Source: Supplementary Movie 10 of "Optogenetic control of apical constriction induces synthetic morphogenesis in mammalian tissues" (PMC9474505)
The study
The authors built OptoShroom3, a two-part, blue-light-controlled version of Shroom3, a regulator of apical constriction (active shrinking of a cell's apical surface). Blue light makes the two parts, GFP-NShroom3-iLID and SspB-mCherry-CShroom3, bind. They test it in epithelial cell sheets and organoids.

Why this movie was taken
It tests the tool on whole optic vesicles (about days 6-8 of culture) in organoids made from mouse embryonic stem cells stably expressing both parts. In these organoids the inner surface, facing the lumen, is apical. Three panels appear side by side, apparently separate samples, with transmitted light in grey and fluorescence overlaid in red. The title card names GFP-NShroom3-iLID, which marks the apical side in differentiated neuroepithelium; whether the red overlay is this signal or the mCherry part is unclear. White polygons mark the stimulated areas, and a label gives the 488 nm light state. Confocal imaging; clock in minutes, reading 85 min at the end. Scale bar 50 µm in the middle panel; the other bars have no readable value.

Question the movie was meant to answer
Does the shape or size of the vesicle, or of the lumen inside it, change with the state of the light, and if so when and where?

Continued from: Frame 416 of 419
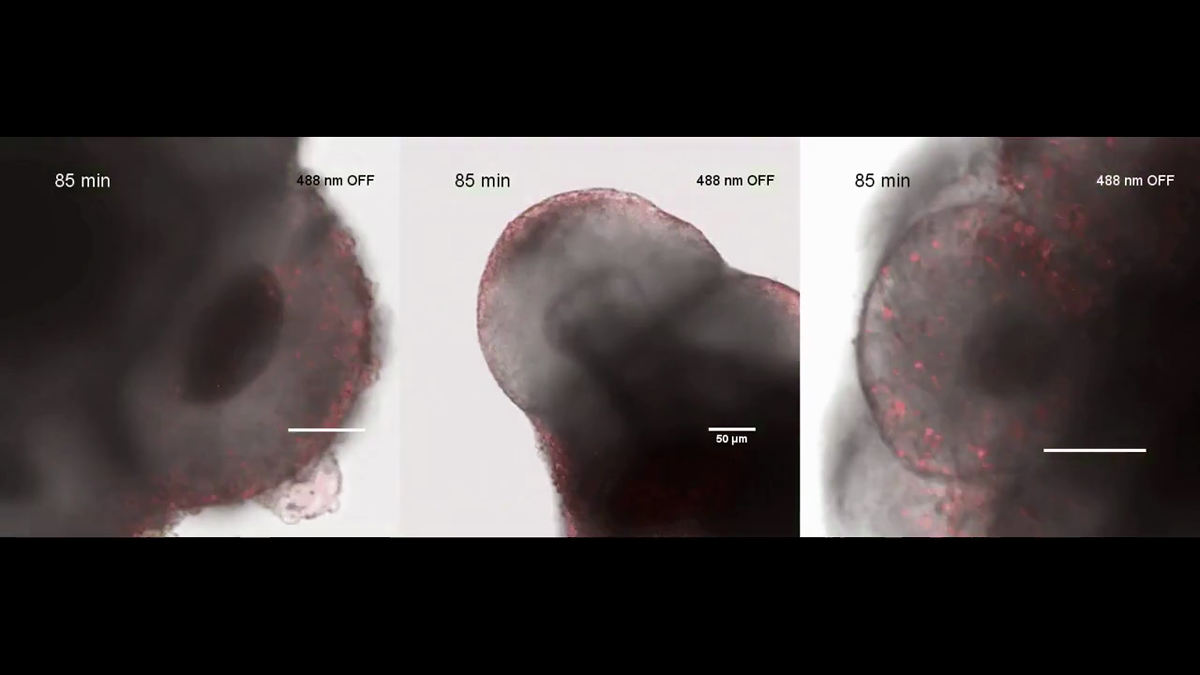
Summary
The optic vesicle's neuroepithelium balances apical tension and tissue stiffness against lumen pressure. OptoShroom3 is designed to tip that balance: blue light couples GFP-NShroom3-iLID, which lines the lumen, to SspB-mCherry-CShroom3, which in Shroom3 biology brings Rho kinase and so activates myosin (PMC4163662).

- 0–10 min, dark: the first lumen keeps its length within about 2% and narrows by a few percent; all outer contours hold.
- 15 min, first lit time point: GFP-NShroom3-iLID outlines the first and third lumens and marks a short arc of the middle one, but no constriction is visible yet.
- 15–70 min, light: the lumens shrink, fastest early. The first shortens by about 12% along its long axis, mostly by 30 min. The third loses 15–20% of its height, half of it by 30 min and the rest slowly, and its wall thickens by slightly more than a tenth. The middle cavity's free-side edge moves inward.
- 75 min, dark: the constricted shape persists, with SspB-mCherry-CShroom3 still faintly lining the first lumen's tip.
- 80–85 min, dark: that band fades. The first lumen regains most of its length but not its cross-section, the middle cavity partly reopens, and the third shows no recovery.

Apical actomyosin contraction is the likely cause, but myosin and Rho kinase were not imaged. The later loops replay this one experiment.

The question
Partly answered. Lumen size changes with light while the outer vesicle shape changes little. The first lumen is long at 10 min (frame 369), shorter at 75 min (frame 297) and longer but narrower at 85 min (frame 416). The third lumen's shrinkage is clearest within the light period, from 15 min (frame 316) to 70 min (frame 294); its diffuse dark edge also lies about 10% farther in after light than before. The middle vesicle agrees but is partly obscured.

The quiet baseline and partial reversal favour a light effect. However, these are single optical planes of three vesicles, without a tool-free or unlit control. Activation outside the polygons is also probable, so spatial selectivity is not established.

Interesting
1. The lumen recovers shape before size. After ten dark minutes the first lumen is only about 5% short, yet its cross-section is still roughly 15% small because it narrows as it lengthens. iLID lets go with a half-time near 20 s (PMC10393062), so slow myosin decay, fluid loss or cell remodelling could hold it. Moderately sure, as the narrowing begins before light and drift could contribute. Test: longer dark recovery in 3D with a myosin reporter, and repeated light pulses.

2. The lumen shrinks inside a nearly fixed outer contour. Fluid may leak between cells, be absorbed or move out of plane while the wall thickens. The shape change is fairly clear; the fluid's route is unknown. Test: 3D lumen volume with a trapped dextran, plus membrane-labelled cell heights.

3. CShroom3 is probably recruited apically and leaves within minutes. SspB-mCherry-CShroom3 beside the first lumen's tip is brighter at 75 min than in the dark before light, then falls close to its old level by 80 min while basal clusters persist. In the companion organoid movie with a separate mCherry panel, an apical band appears under light, is present at 75 min and is gone at 80 min. Moderate confidence: only one vesicle here shows it. Test: separate-channel mCherry imaging at second-scale intervals around light-off, with a non-binding SspB control.

